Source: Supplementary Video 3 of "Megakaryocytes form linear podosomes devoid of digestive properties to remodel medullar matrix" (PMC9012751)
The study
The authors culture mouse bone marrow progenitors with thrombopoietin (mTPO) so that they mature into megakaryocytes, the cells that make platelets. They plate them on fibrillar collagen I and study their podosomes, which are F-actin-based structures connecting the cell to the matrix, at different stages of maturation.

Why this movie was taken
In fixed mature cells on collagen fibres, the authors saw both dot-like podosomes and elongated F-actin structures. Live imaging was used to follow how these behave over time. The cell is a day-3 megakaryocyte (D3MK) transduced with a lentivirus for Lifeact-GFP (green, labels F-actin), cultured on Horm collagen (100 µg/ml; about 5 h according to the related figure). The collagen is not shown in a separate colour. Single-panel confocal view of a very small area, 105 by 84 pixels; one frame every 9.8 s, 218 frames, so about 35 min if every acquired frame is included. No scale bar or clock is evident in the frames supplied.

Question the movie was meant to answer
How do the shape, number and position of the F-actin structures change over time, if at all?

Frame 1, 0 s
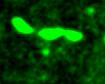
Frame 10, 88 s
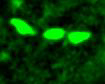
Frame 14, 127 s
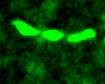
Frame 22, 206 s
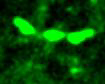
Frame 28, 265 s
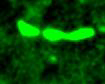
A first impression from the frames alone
Breaks recur at nearly the same two places for 35 min, as if the band remembers its weak points. Seen: the waist that splits at 0-88 s, the outer gaps at 363-431 and 1039-1127 s, and the late waist at 1882-2078 s all lie at nearly the same place, apart from a slow drift of a few native pixels toward the outer end. The notes treated the late waist as a new weak point. Inner gaps at 608, 813-843, 951-1127 and 1215-1450 s also cluster, roughly a quarter of the field width from the outer one. Breaks at about 470-480 s and the shift near 1039 s are partial exceptions. Known: podosome actin renews within minutes, so the filaments themselves should not store this position. Inference: something longer-lived marks the nodes, such as gaps in integrin clusters, fibre crossings or D-banding/branch defects, or borders between persistent podosome units. Alternatively, the bend in the band imposes a fixed mechanical weak point.

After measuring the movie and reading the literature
Actin rod reopens at its old seams
In one filmed megakaryocyte, a rod of actin that splits and reseals reopened within about 0.3 µm of an earlier split in 8 of 9 cases, although one of its two seams was lost for good after about 25 minutes and the cause was not tested.

Three tests that would settle the cause cannot be run: no adhesion marker, no collagen image and no unsaturated intensity exist for this rod. What follows is about where it breaks, in one band of one cell.

Megakaryocytes lay actin along collagen as dots or rods called linear podosomes. The paper says dots fuse into rods, and rods can split again. Here three bodies in a row join and part. In a search without preset positions, 8 of 9 reopenings lay within 3 px, about 0.3 µm, of one of two seams; the ninth, at frame 59, missed by 5 px. Clustering beats random placement at all five depth cut-offs, in tip or image coordinates (p<=0.001). Two looser tests that included tip flicker did not (p=0.25, 0.62).

The first reader's '35 minutes at two places' holds only for the outer seam. The inner one never reopens after frame 151, about 25 minutes, as the end unit shrinks or is absorbed.

I favour lasting podosome units that swell into contact and draw back, parting at their borders. In 59 of 74 fully bridged frames the narrowest point is at a seam, and the outer gap stayed put while the tip grew 12 px. Losing a seam with its unit fits. But the outer notch faded to 1% during a 10-minute closure and still returned. That fits a hidden marker, such as adhesions or collagen, at least as well; saturation could also hide a notch. In Video 8 actin matched collagen brightness on 2 of 3 fibres, with bleed-through possible. The bend is weak for the inner seam and not excluded for the outer.

Other movies give limited support. In Video 6 five gap sites persist for 37 minutes, but mostly as standing gaps; one closed repeatedly. In Video 5 two gaps stay in place, yet its one fused junction did not reopen (0 of 1). Video 4 is too short.

Fig. 3a shows this movie's first 12.3 minutes as 'Fusion', with the junctions apart again at 6.5 and 8 minutes; the passages read do not remark on recurrence. Figs 5 and S2 do not address it. The principle is known: in dendritic cells, lasting integrin arrays host returning actin cores. What remains new is modest: splits in a linear podosome returning to the same seams. Imaging actin below saturation with an integrin marker and collagen would decide the cause.

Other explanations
1. Collagen feature (crossing, branch, twist) marks the sites: about 25%. For: survives full closure without a visible notch; in Video 8 mean actin correlates with collagen on 2 of 3 fibres (r=0.45, 0.35; shift fraction 0.015, 0.020), though bleed-through or depth could do this; thin fibre r=0.19, 0.256. Active beta1 integrin winds periodically on a fibre in Fig. 7a (by eye). Against: the inner seam disappears, unless the fibre moved. Needs collagen imaged with this rod: cannot be run.
2. Bend as mechanical weak point: about 10%. For: outer seam (x 65-70) is near the lowest point of the curve (x 70-75). Against: about 5 px offset, and no consistent sharp bend at the inner seam. Not excluded for the outer seam.
3. Fixed distance from the tip: about 5%. After f22 tip coordinates cluster slightly better than image coordinates (rms 2.24 vs 2.82), which is for it or for common drift; early tip growth without gap movement is against it.
4. Saturation or blur alone: about 5%. It exaggerates fusion but does not place deep gaps (peak down to 52-138 of 255) at the same sites.
5. Chance: about 5%. Unlikely for deep waists (p<=0.001 in ten variants), but episodes are treated as independent, and the looser raw-gap tests were not significant.

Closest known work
Nearest, opened: PMC4179490, dendritic cells: beta2 integrins form a persistent framework hosting repeated actin cores at the same or adjacent sites; 17±3% of sites hosted a return; core lifetime 196 s. Same: position outlives actin. Differs: separate dots, return of cores rather than gaps, integrin imaged. Left as new: in a linear podosome on collagen, splits return to the same seams (8 of 9 reopenings, one band). PMC9012751 (source, opened): same movie, fusion and fission without recurrence of place. PMC12364889 (opened): review saying cores fuse along the fibre and the ring reorganises around a new linear core; lasting seams would qualify this. PMC5765046 (abstract opening only): rosette fission. PMC10709148 (abstract opening only): invadosomes favour bent fibril segments, a lead for the bend rival. PMC3562466: not available.

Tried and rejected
Raw-gap random test with tip flicker and isolated dips: not significant (p=0.25, 0.62); waist-based test excluding the tips is significant at every cut-off tried. Hysteresis positions in fixed ±4 px windows: replaced by an unrestricted search. Bend: offset from outer seam, absent at inner seam. Fibre feature: mixed in Video 8. Video 5 as a repeat of reopening: failed, 0 of 1. Tests that cannot be run here: adhesion marker with actin, collagen under this rod, unsaturated intensity. PMC3562466 not available. Searches 22, 23, 27, 34 found no report of recurring break sites in linear podosomes.

